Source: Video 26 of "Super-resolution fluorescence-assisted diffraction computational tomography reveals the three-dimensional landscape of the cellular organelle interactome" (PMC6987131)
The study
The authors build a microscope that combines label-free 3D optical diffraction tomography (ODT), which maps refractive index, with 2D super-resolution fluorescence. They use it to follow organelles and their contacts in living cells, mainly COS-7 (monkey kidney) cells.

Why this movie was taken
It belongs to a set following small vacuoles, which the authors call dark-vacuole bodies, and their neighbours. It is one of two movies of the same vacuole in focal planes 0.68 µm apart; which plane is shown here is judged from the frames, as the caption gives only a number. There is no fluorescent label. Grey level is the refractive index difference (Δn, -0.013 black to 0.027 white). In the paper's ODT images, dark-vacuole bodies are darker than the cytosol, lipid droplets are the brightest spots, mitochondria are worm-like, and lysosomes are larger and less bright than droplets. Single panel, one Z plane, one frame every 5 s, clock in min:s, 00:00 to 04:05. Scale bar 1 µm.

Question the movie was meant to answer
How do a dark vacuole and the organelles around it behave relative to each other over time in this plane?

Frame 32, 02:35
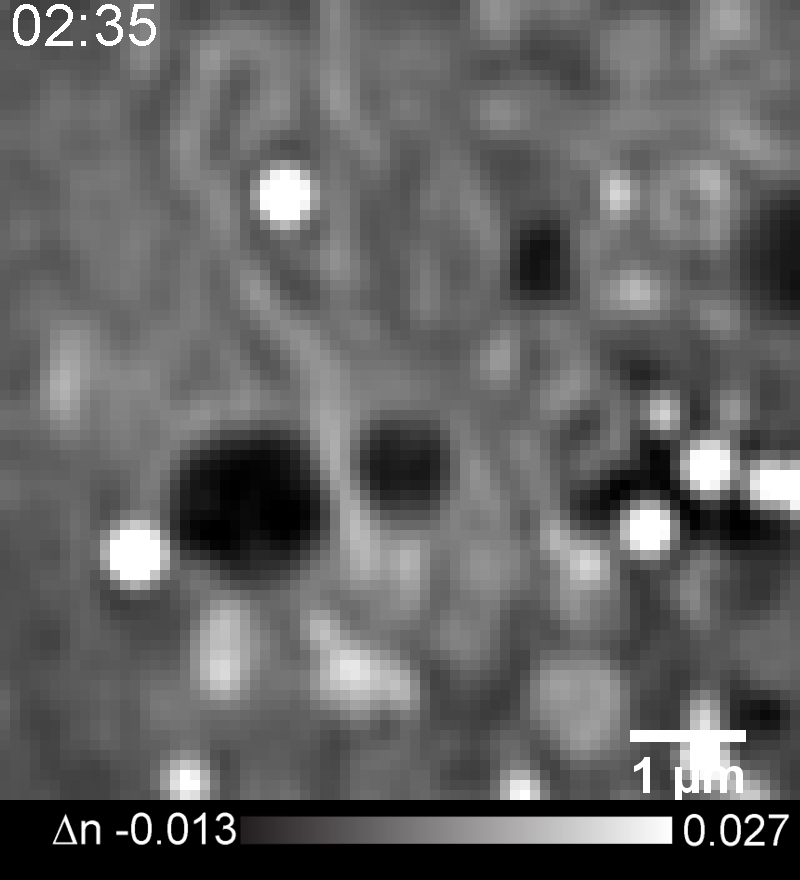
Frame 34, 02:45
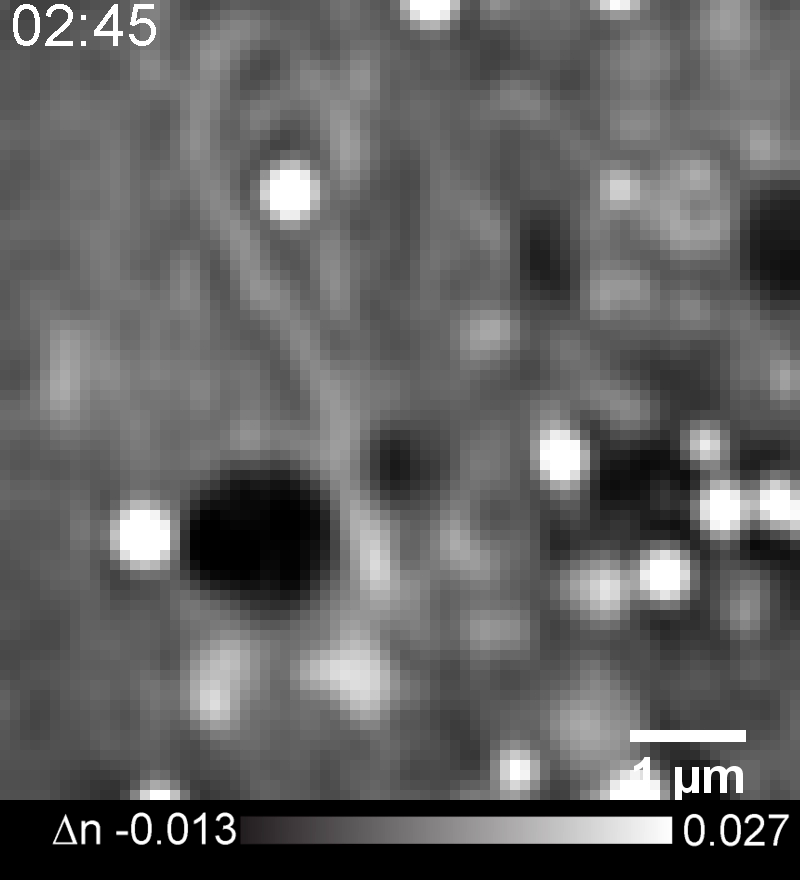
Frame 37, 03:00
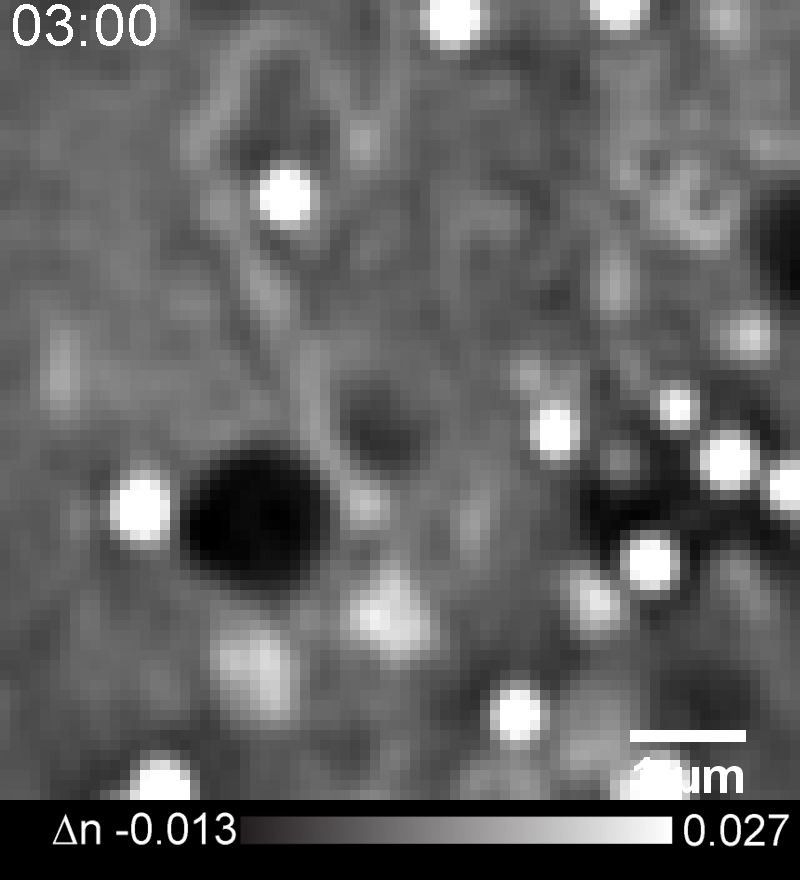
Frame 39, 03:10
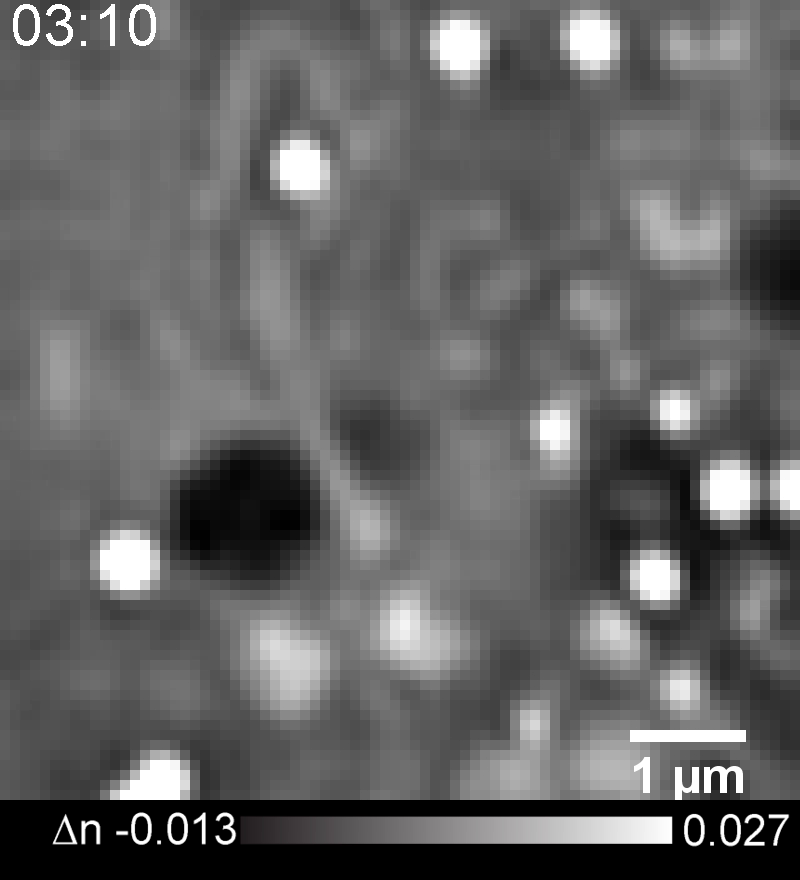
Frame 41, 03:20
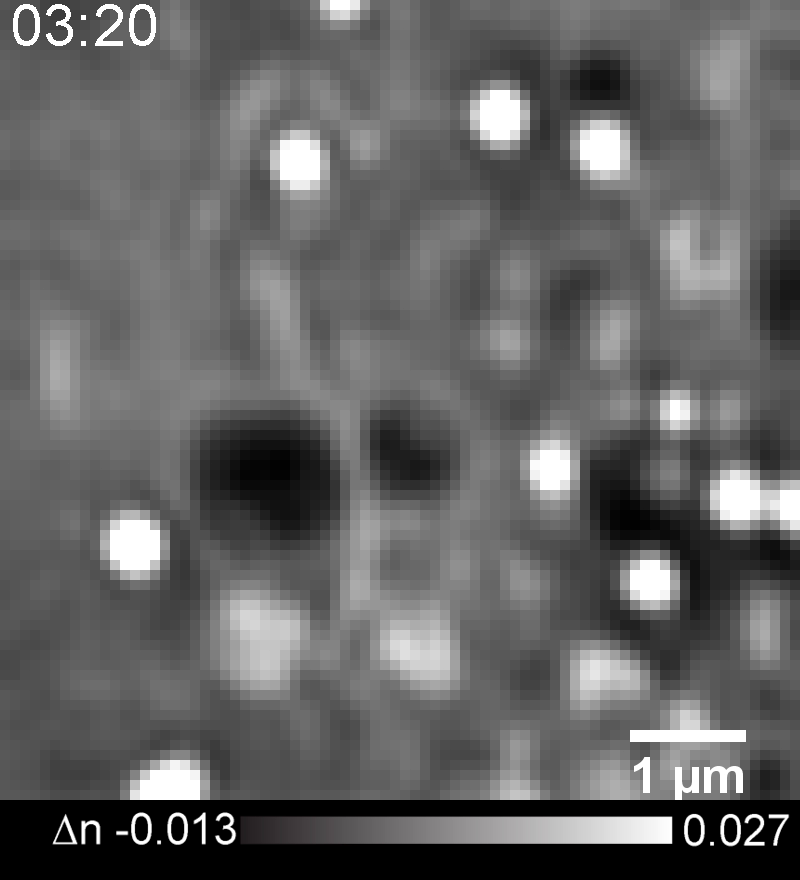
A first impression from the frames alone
A droplet and a lysosome-like body travel as a pair for about 90 s, then the gap widens. The notes follow the vacuole's droplet but miss this pair. By 02:35 an elongated dense streak has become a compact body about 0.4-0.5 µm across, next to the leading droplet. Their centres stay roughly 0.45-0.65 µm apart until 03:10 and widen to about 0.8-0.9 µm at 03:15-03:35. They return to about 0.6 µm at 03:45, then part to about 1 µm by 04:00. Meanwhile the droplet descends about 1.4 µm and the body descends with it. From 03:55 the body elongates and looks two-lobed. This is longer shared travel than the vacuole and its droplet show. A lysosome-droplet contact or joint transport is possible, but identity is inferred from refractive index alone and local flow could carry both.

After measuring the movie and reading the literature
Droplet and lysosome-like body briefly drift together
In one living monkey-kidney cell, a bright droplet and a nearby dense body moved side by side for about 45 s and then in the same direction across a visible gap, but other close pairs in the same crowded patch move in step as strongly, so this one event does not show that the two are attached.

What would decide this is missing: labels for the two bodies and their distance in 3D. The one decisive-looking test that could be run, co-motion after removing local flow, did not single this pair out: 3 of 9 close pairs pass it, all in the same cluster.

What is seen is one pair in one cell. A bright droplet and a moderately dense body descend at lower right. Their centres are 0.47-0.64 µm apart from 02:35 to 03:10, 0.83-0.96 µm from 03:15 to 03:40, 0.72 µm at 03:45 and about 1 µm from 03:55. So the close phase lasts about 45 s, not 90 s, and the rest of the shared descent has a visible gap. From 02:35 to 03:45 the droplet moves down 1.03 µm and the body 1.38 µm, but the body does most of its moving first. Its three quick leftward steps after 03:45 may be an identity swap. The vacuole's own droplet stays beside it in 50 of 50 frames, so this pair is not the longer association in time.

The steps correlate (0.62, p 0.004), and 0.58 remains after flow subtraction (p 0.006), but the close phase alone does not reach significance (0.48, p 0.09). I first leaned on broad cytoplasmic flow. The residual, and the body's weak following of local texture (0.36), count against that. The control narrows it: two other close pairs in the same droplet cluster keep 0.55 and 0.51, while 0 of 12 sampled distant pairs do. The better reading is coherent motion of a small crowded cluster (inference, about 60%). A brief droplet-lysosome contact remains possible (28%). A dark body in the sister plane descends as well, following the droplet weakly (0.47) but not the dense body (0.14), so a shared vacuole carrier is unsupported.

It does not repeat in the two other testable movies, which hold only three close pairs; Video 24 has almost no droplets.

Fig. 5m shows this movie only to 01:40 and marks other structures. The nearest known result is the same paper's Fig. 5n, a transient assembly with both droplet and lysosome; droplet-lysosome contacts are otherwise established (PMC8908909; PMC11124685). What is left as new is a single unlabelled instance, with cause and identity untested. I rate it low.

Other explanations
1. Transient droplet-lysosome contact or tether, 02:25-03:10 (about 28%). For: 0.47-0.64 µm centre distance, touching at about 200 nm resolution; residual 0.56. Against: residual in the close phase alone 0.48, p 0.09; a gap opens while both still descend; 2 other cluster pairs score the same; identity unmarked; a contact of tens of nm is below resolution.
2. Both carried by a third body, the dark vacuole beside them (about 7%). For: it descends 1.24 µm in the other plane; the paper shows vacuole-droplet-lysosome assemblies (Fig. 5n). Against: its steps do not follow the dense body (0.14, p 0.47); in this plane the dark patch may partly be the droplet's halo.
3. Identity swap or focus change (about 5% for the main event; more for 03:50-04:05). For: jumps at frames 46-49. Against: frames 32-46 (tracked by hand-seeded peaks) and 30-44 (automatic linking) agree. Different depth is NOT excluded: absence from a plane 0.68 µm away at most frames only bounds it, and at frames 49-50 there is signal there (162-168) at the body's position.
4. Stage drift or reconstruction jitter: rejected as the sole cause (whole-field steps mostly 0-0.1 µm).

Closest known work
Nearest: PMC6987131, the source (opened in passages, Fig. 5 viewed). Same method and cell type, transient complexes holding a droplet and a lysosome, but joined through a vacuole; left as new is only one unlabelled close pair with step statistics.
PMC8908909 (opened, passages): review with a section on droplet-lysosome contact sites; same contact type, not unlabelled pair motion.
PMC11124685 (opened, passages): labelled droplet-lysosome proximity and microlipophagy in hepatocytes; no seconds-scale co-travel in the passages read.
PMC12642657 (opened, passages): ESCRT control of droplet delivery to lysosomes; mechanism, not motion.
PMC8067576 (opened, passages): droplet motility brings droplets to lysosomes; general.
PMC6922317 (opened, passages): refractive-index imaging of droplets and endocytic bodies and of multi-organelle rotation; shows collective motion is known, not this pair.
PMC10582609 (search result only, not opened): droplet tracking with mitochondrial contacts.
PMC5536967 (from memory) is not in the open collection and is not used.

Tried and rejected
Rejected: duplicated frames; stage drift as sole cause; broad local flow as sole cause (residual survives); specific attachment as shown (3 of 9 close pairs behave alike). Weak detector: the plainly adjacent vacuole and droplet score only 0.48 over the movie and 0.31 in frames 32-46. Net shared travel is not unique by the slower partner: a pair starting at frame 40 moved 0.66 and 0.44 µm, against 0.45 and 1.32 µm for the target in its linked run, although that other pair's steps are uncorrelated (-0.21). Same-depth claim from my first draft withdrawn: one other plane cannot establish it. Video 24 has almost no droplets. Not run for lack of data: full 3D tracking, LAMP1 or LysoView plus a lipid dye.

